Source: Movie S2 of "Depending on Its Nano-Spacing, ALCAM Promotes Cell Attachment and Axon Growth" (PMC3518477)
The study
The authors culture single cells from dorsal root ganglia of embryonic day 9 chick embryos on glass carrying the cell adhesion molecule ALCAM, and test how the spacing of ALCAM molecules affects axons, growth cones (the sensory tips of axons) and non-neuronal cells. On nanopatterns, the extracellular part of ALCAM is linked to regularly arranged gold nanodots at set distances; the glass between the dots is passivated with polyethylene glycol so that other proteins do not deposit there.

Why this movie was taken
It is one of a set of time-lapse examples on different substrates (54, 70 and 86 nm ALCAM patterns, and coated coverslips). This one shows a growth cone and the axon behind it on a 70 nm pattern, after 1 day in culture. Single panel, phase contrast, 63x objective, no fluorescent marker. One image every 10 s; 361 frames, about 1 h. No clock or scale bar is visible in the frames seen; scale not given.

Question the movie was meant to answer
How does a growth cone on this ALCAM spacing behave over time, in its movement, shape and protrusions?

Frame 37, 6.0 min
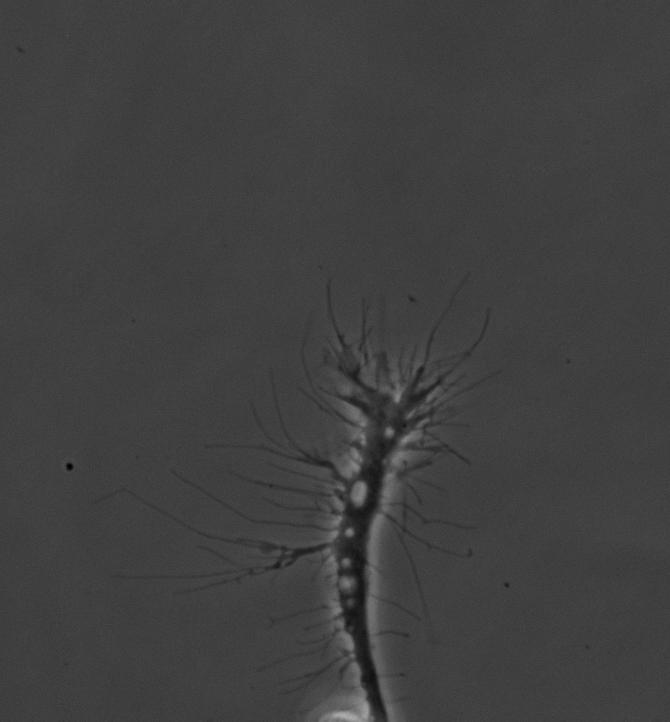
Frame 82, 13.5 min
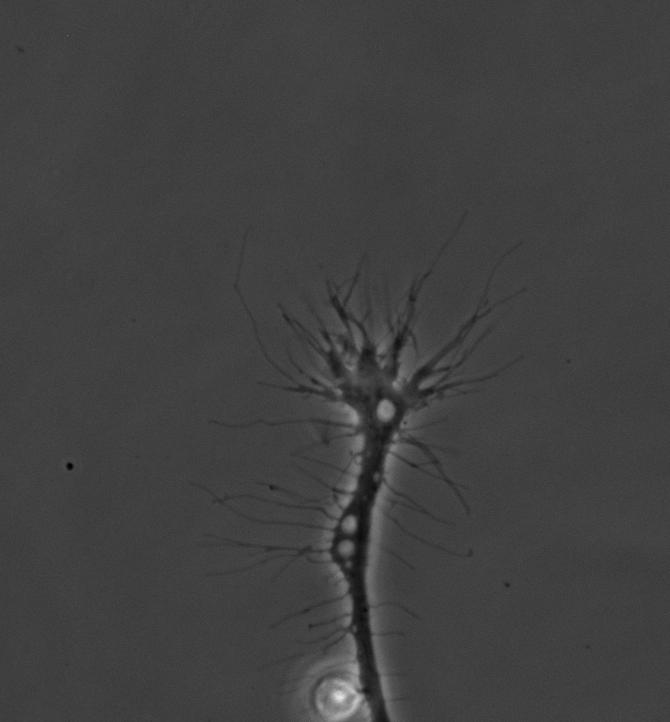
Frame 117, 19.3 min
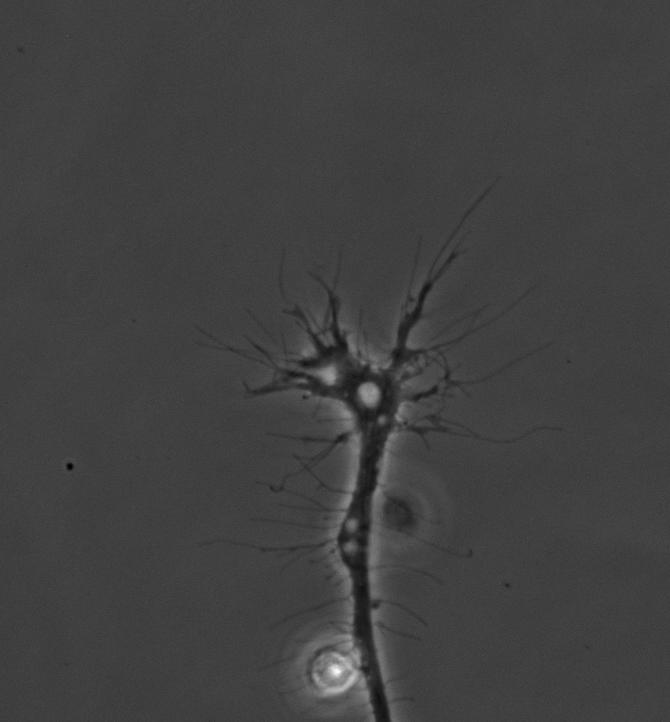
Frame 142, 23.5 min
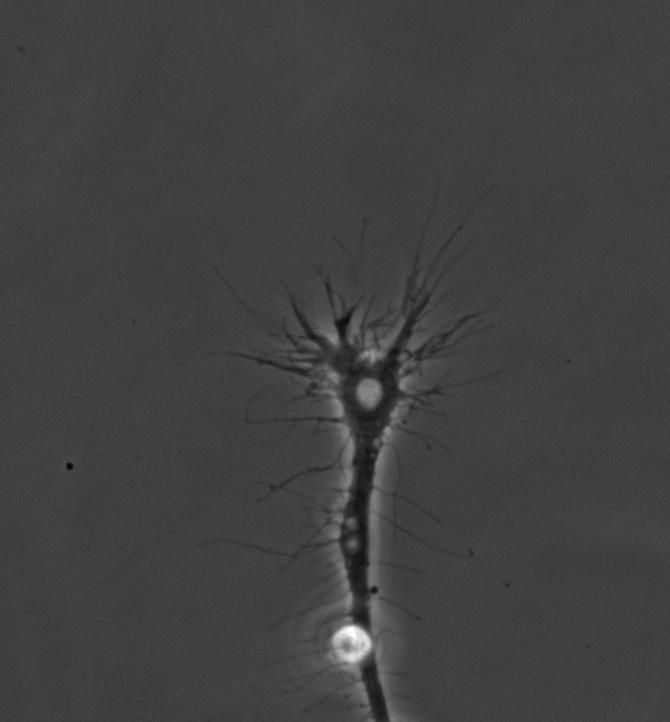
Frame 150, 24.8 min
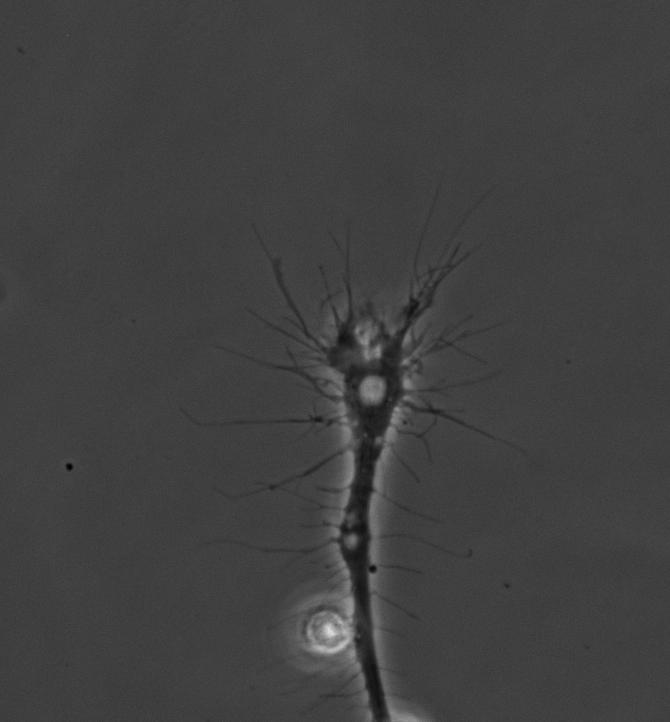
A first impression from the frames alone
The life cycle of the large vacuole-like body roughly matches the stall: it swells as the core slows and shrinks as the tip escapes. Seen in frames: a small bright dot in the new growth cone neck at about 5 to 6 min swells severalfold by about 12 min and is near its largest at about 24 min. The core slows over this period and stalls from about 19 to 23 min. The body stays large through most of the stall, then shrinks between about 45 and 60 min as one arm fills and forms a new cone. Established knowledge: growth cones store and recycle membrane, and collapsing protrusions are endocytosed. Inference: the body could be a membrane and fluid store filled while protrusions collapse without advance and drawn on when extension resumes. It could also be a physical plug that hinders microtubule and cytoplasm entry. One cycle in one cell cannot separate cause from consequence or coincidence.

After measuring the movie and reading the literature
Growth cone bubble swells, then slowly shrinks
In one nerve growth cone a bright bubble swelled about 11-fold over 35 minutes and then slowly shrank as a new tip grew past it, but other bubbles in the same study did not show that their size controls or follows growth speed.

What decides cause cannot be run here: no dye marks the vacuole, nothing changes its size, and there is one growth cone per substrate. The following is about timing only.

The growth cone on the 70 nm ALCAM pattern carries a vacuole that swells and shrinks. It first shows as a faint spot in the centre of a freshly formed cone at about 3 min. Its area rises from 63 px2 at 4-6 min to about 700 at 38-40 min and falls to 421 by the end; a second segmentation agrees. Drift, background, repeated frames and focus do not explain it.

The timing differs from the first account. The body is largest at about 40 min, not 24. It swells through 5-25 min while it is still being carried forward, and shrinks clearly only from about 52 min, when one arm fills and becomes the new tip. Speed and vacuole growth rate show no correlation (rho -0.02, 18 windows); speed and size show a weak negative one (-0.37, p 0.13). The front measure is noisy, so neither carries much weight.

In the same axon an older vacuole, already in the shaft, loses about three quarters of its area between 10 and 22 min, exactly while the new one swells. That speaks against a filling and draining shared along the axon. But a small neighbour grows behind the new tip while the big one shrinks, so position alone does not set size.

Of six vacuoles followed in three axons, four were lost or shrank after the tip passed, two did not. Only two shrank gradually, both in this axon. In the 54 nm movie a vacuole travels with an advancing cone at steady size, slides back and vanishes within about a minute. In the 86 nm movie one fades sharply after the tip leaves and another persists at a branch point. Only the main vacuole swells strongly. The full cycle thus repeats in none of the four other movies.

I infer that shrinkage goes with being left behind rather than with the stall, at about even odds. A plug is unlikely, since the winning arm fills while the vacuole is still large. A local membrane store is untested.

The paper reports long pauses on 70 nm, and I found no mention of vacuoles in it, though its figures show such bodies; its other time-lapse plots do not measure them. Large stationary central-domain vacuoles are known, with lifetimes of 10-20 min cited. What is left is one long size record of a known structure.

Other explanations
1. Membrane and fluid store filled in the stall and drawn on for extension (about 15%). For: V1 shrinks as one arm fills from about 52 min. Against: Va shrinks while V1 grows, m_L grows while V1 shrinks, swelling precedes the stall. A local store is not excluded.
2. V1 is one idiosyncratic vacuole with its own ageing clock, unrelated to place or stall (about 20%). For: only V1 swells strongly, S1_A and S3_A end suddenly, m_L and S3_B break the place rule. Against: V1 and Va both shrink only when well behind the tip.
3. Flattening or squeezing that alters projected area (about 7%). For: V1 becomes oval as the centre widens. Against: both axes rise and fall together.
4. Plug that causes the stall (about 3%). For: V1 is wide relative to the neck. Against: the arm fills while V1 is 60-80% of peak size; in S1 a cone advances with a vacuole filling much of the neck.
5. Stress or osmotic vacuolation (about 4%). Not testable without a probe; cones stay active.
6. Focus, drift or threshold artefact for V1 (about 1%). Excluded by checks. For the fading in S1 and S3, movement out of focus is not fully excluded.

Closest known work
Nearest opened: PMC3337222 (Hines and Henley 2012; passages). Same: 'an abundance of large stationary vacuoles' in the central domain of growth cones, 0.5-1.25 um, stationary vacuoles in 85% of cones, FM-dye positive. Different: Xenopus, seconds-long labelling, no size record; bulk endocytosis correlates positively with the rate of axon extension, which does not favour a store filled by stalling.
PMC6576535 (Dailey and Bridgman 1993, vacuole dynamics in growth cones): tried, not in the open collection; as cited in PMC3337222, central-domain vacuoles live 10-20 min and often open to the surface.
PMC4870373 (in searches, checks, not opened): growth cone size against growth rate in Aplysia, not vacuoles.
What is left as new: one continuous 55-min size record of a single vacuole, longer than the cited lifetime.

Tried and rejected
My earlier claim that vacuoles generally swell in the centre and shrink when passed was narrowed after checks: S1_A and S3_A end by fast fading, S3_B persists, S1_A never swells. A radial half-maximum tracker jumped between objects. Two front masks are noisy and miss thin arms. Automatic fronts in S1 and S3 failed, so tip motion there is by eye. One scale-space run gave S3_A a rising radius (5.5 to 7.6 px) at frames 121-230, against my reading; its position had jumped about 12 px and the boxed re-measurement gives 5.7 falling to 3.5, so S3_A's size is uncertain. That tracker also lost V1 at its size cap. Searches in checks found no paper linking one vacuole's size to a stall.

